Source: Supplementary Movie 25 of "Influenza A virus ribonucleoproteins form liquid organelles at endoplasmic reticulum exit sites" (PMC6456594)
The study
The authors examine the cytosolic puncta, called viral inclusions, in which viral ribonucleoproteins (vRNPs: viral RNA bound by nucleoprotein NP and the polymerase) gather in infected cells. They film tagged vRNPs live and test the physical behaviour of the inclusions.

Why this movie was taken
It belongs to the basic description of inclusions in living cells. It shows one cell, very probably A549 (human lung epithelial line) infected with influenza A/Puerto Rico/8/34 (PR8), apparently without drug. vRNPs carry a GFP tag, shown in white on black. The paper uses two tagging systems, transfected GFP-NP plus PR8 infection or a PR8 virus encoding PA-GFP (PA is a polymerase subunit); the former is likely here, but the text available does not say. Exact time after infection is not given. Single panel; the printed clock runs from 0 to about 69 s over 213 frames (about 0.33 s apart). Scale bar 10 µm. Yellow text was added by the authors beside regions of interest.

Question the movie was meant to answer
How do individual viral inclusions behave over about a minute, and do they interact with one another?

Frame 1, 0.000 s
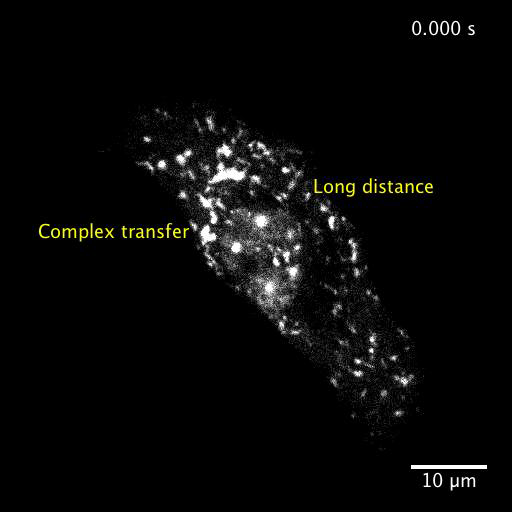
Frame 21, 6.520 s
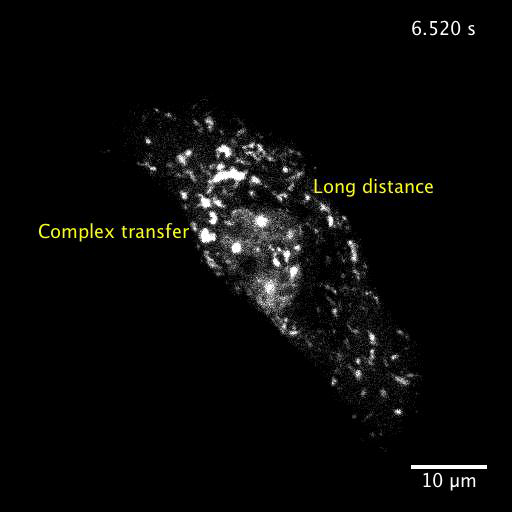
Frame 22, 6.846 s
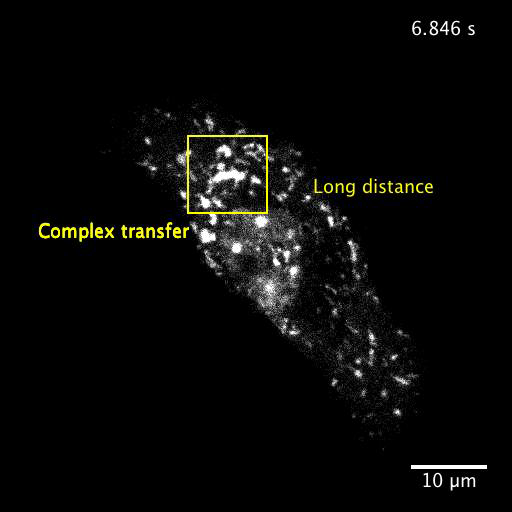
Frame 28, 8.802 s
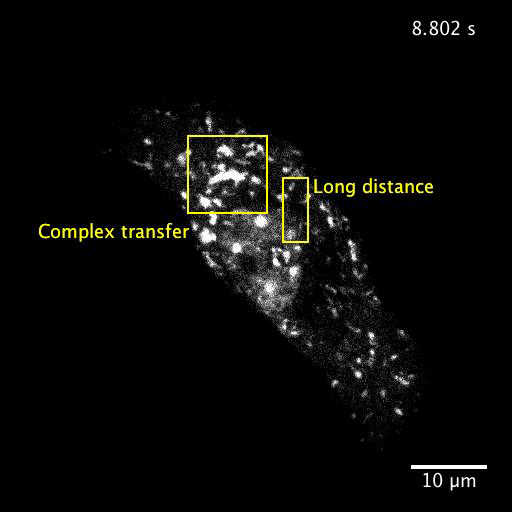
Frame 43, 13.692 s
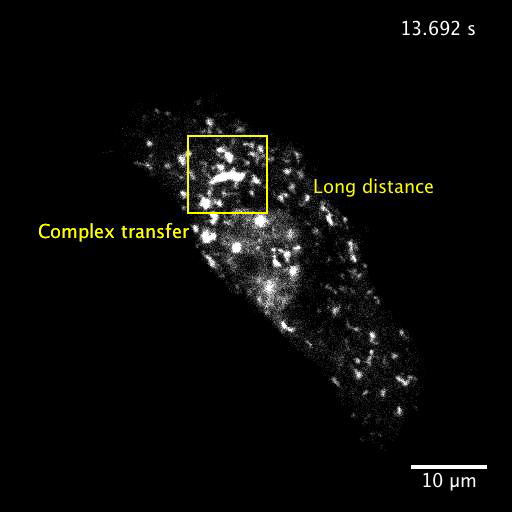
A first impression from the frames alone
Loops recur in three cytoplasmic places and interconvert with rods and paired bodies. Seen in frames: the cluster on the cell-edge side of the 5 µm inclusion looks like an open mesh or loop early (about frames 1-25) and near frames 85-97, a compact rod near frames 140-152, and an open U or box near frames 188-194. The flank loop beside the nucleus appears around frames 134-146, breaks up, then returns at about the same place and size by frames 198-206. The far-flank hook also opens into a small loop near frame 144. Inference: a return at the same place argues for a lasting curved scaffold, such as a vesicle, a bent tubule or an ER loop. A flat ring turning edge-on would look like a rod and then reopen, so some apparent pinching and rejoining may be rotation rather than fission and fusion. A simple liquid droplet would not be expected to reopen as a ring.

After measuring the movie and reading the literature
Influenza inclusions bend into loops and reopen
In one infected cell, three of three named spots show clumps of influenza genetic material changing among strands, open curves and small loops within seconds, but loops are no more frequent than crowding alone would give, and no membrane was labelled that could show what holds them.

The first reader saw loops of viral inclusions turning into rods or paired bodies in three places and suggested a curved scaffold, perhaps a ring turning edge-on. Two needed tests could not be run: no membrane is labelled, and the movie has one focal plane. One test came out against: closed loops number 0.89 per frame, against 0.82 when inclusion patches are shuffled locally.

What is seen, in one cell, is curved or loop shapes at three of three named sites. Clear repeated cycling is seen at one of three. At the cell edge a beaded broken ring becomes a small eye, an open U, a box at frames 108-120, a 2.3 µm rod near 144-150 and a U again about 185-195. On the far flank a hook becomes a compact loop within about two seconds and later two bodies; its lumen is near the resolution limit. Beside the nucleus a C-shaped strand nearly closes at 134-160, opens, and encloses a space at 199-209 by a different upper arc, so "same place and size" is not upheld.

Rotation is disfavoured but not excluded. At the edge the far side separates by eye and fades about fourfold. But my centroid window could not show full approach, and the kymograph narrows. At the flank signal is steady within about 3%, which both folding and rotation predict. The earlier object is mostly longer than the loop, with overlapping ranges.

A bending strand is my preferred reading at about one half, because strands look continuous over many frames. Chance arrangement stays a serious rival. The scaffold is inferred. The paper reports inclusions next to ER tubules, but in Movie 17 vRNP spots do not trace ER polygons.

Of five other movies, one, Movie 16, has a ring. It lasts and surrounds a round dark core, so it looks more like vRNP around an organelle; cycling repeats in none. The slower movies are weak negatives.

Supplementary Fig. 1d uses other events from this movie, and the text passages I read describe deformation, fusion and fission but no loops. Fig. 4 was not opened. The nearest paper, on ATG9A, has tubular vRNP networks after depletion; vRNPs on tubulated ER are known from electron microscopy. What is left as new is a live, undepleted, single-cell example. Fast volumetric imaging with Rab11 and ER labels would decide.

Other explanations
1. Chance arrangement of crowded, slowly moving inclusions (about 30%). For: loop count matches the shuffled null, and slow objects would re-form loops nearby. Against: continuous strands that bend over many frames at flank and nuclear flank. Coherent motion of rim pieces was not measured.

2. Flat ring turning edge-on (about 10%; disfavoured, not excluded). For: flank signal is conserved, and rod lengths (2.3 µm edge, straight part of the flank hook) are near loop size; the edge kymograph narrows. Against: at the flank the earlier object is a hook, mostly longer than the loop (2.7-3.1 vs mostly 2.3-2.7 µm), and at the edge the rim visibly breaks and one side fades.

3. vRNP coating a round organelle or vacuole (about 10% in this movie; the leading reading for Movie 16). For: Movie 16 ring around a dark core. Against here: holes change from eye to U to box within seconds.

4. Pure liquid droplets. Against at these 3 sites: thin curved shapes do not round up within 69 s. Says nothing about rounder inclusions elsewhere.

5. Annotation, drift, splice: annotation affects some automatic holes only; shapes are also seen in frames without the box (1-20, 144-213).

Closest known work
Nearest, opened in passages: PMC10695400: vRNP/Rab11a form a tubular network on microtubules after ATG9A depletion, rounded inclusions in controls; fission and fusion on ER. Same: tubular vRNP shapes. Left as new: strands curling to loops and reopening in seconds in a cell without depletion, 1 cell.
PMC5680169 (passages read): EM, vRNP components and Rab11 on tubulated ER with three-way junctions. Same: possible curved support. Differs: fixed cells.
PMC12286409 (passages read): without RAB11A, NP looks reticulated along ER-adjacent membranes. Differs: depletion, fixed cells.
PMC10154025 (passages read): inclusion roundness and hardening; no loops in passages read.
PMC6946661 (listing only): light-sheet Rab11A/vRNA. PMC4792379 (listing only): live vRNP imaging. Neither opened.

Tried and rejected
Simple thresholding joined the edge cluster to the yellow box; masking it makes false holes at box borders. Hole depth alone was not usable near the nucleus (diffuse signal gives about 25). An excess of loops over shuffled patches was sought and not found; a similar detector finds the obvious rings (perinuclear 213 of 213 frames, Movie 16 205 of 206). Rotation: my arc-centroid test is limited by its fixed window and the flank length ranges overlap, so I no longer count either as a refutation. Return of the nuclear-flank loop at the same size was not upheld.

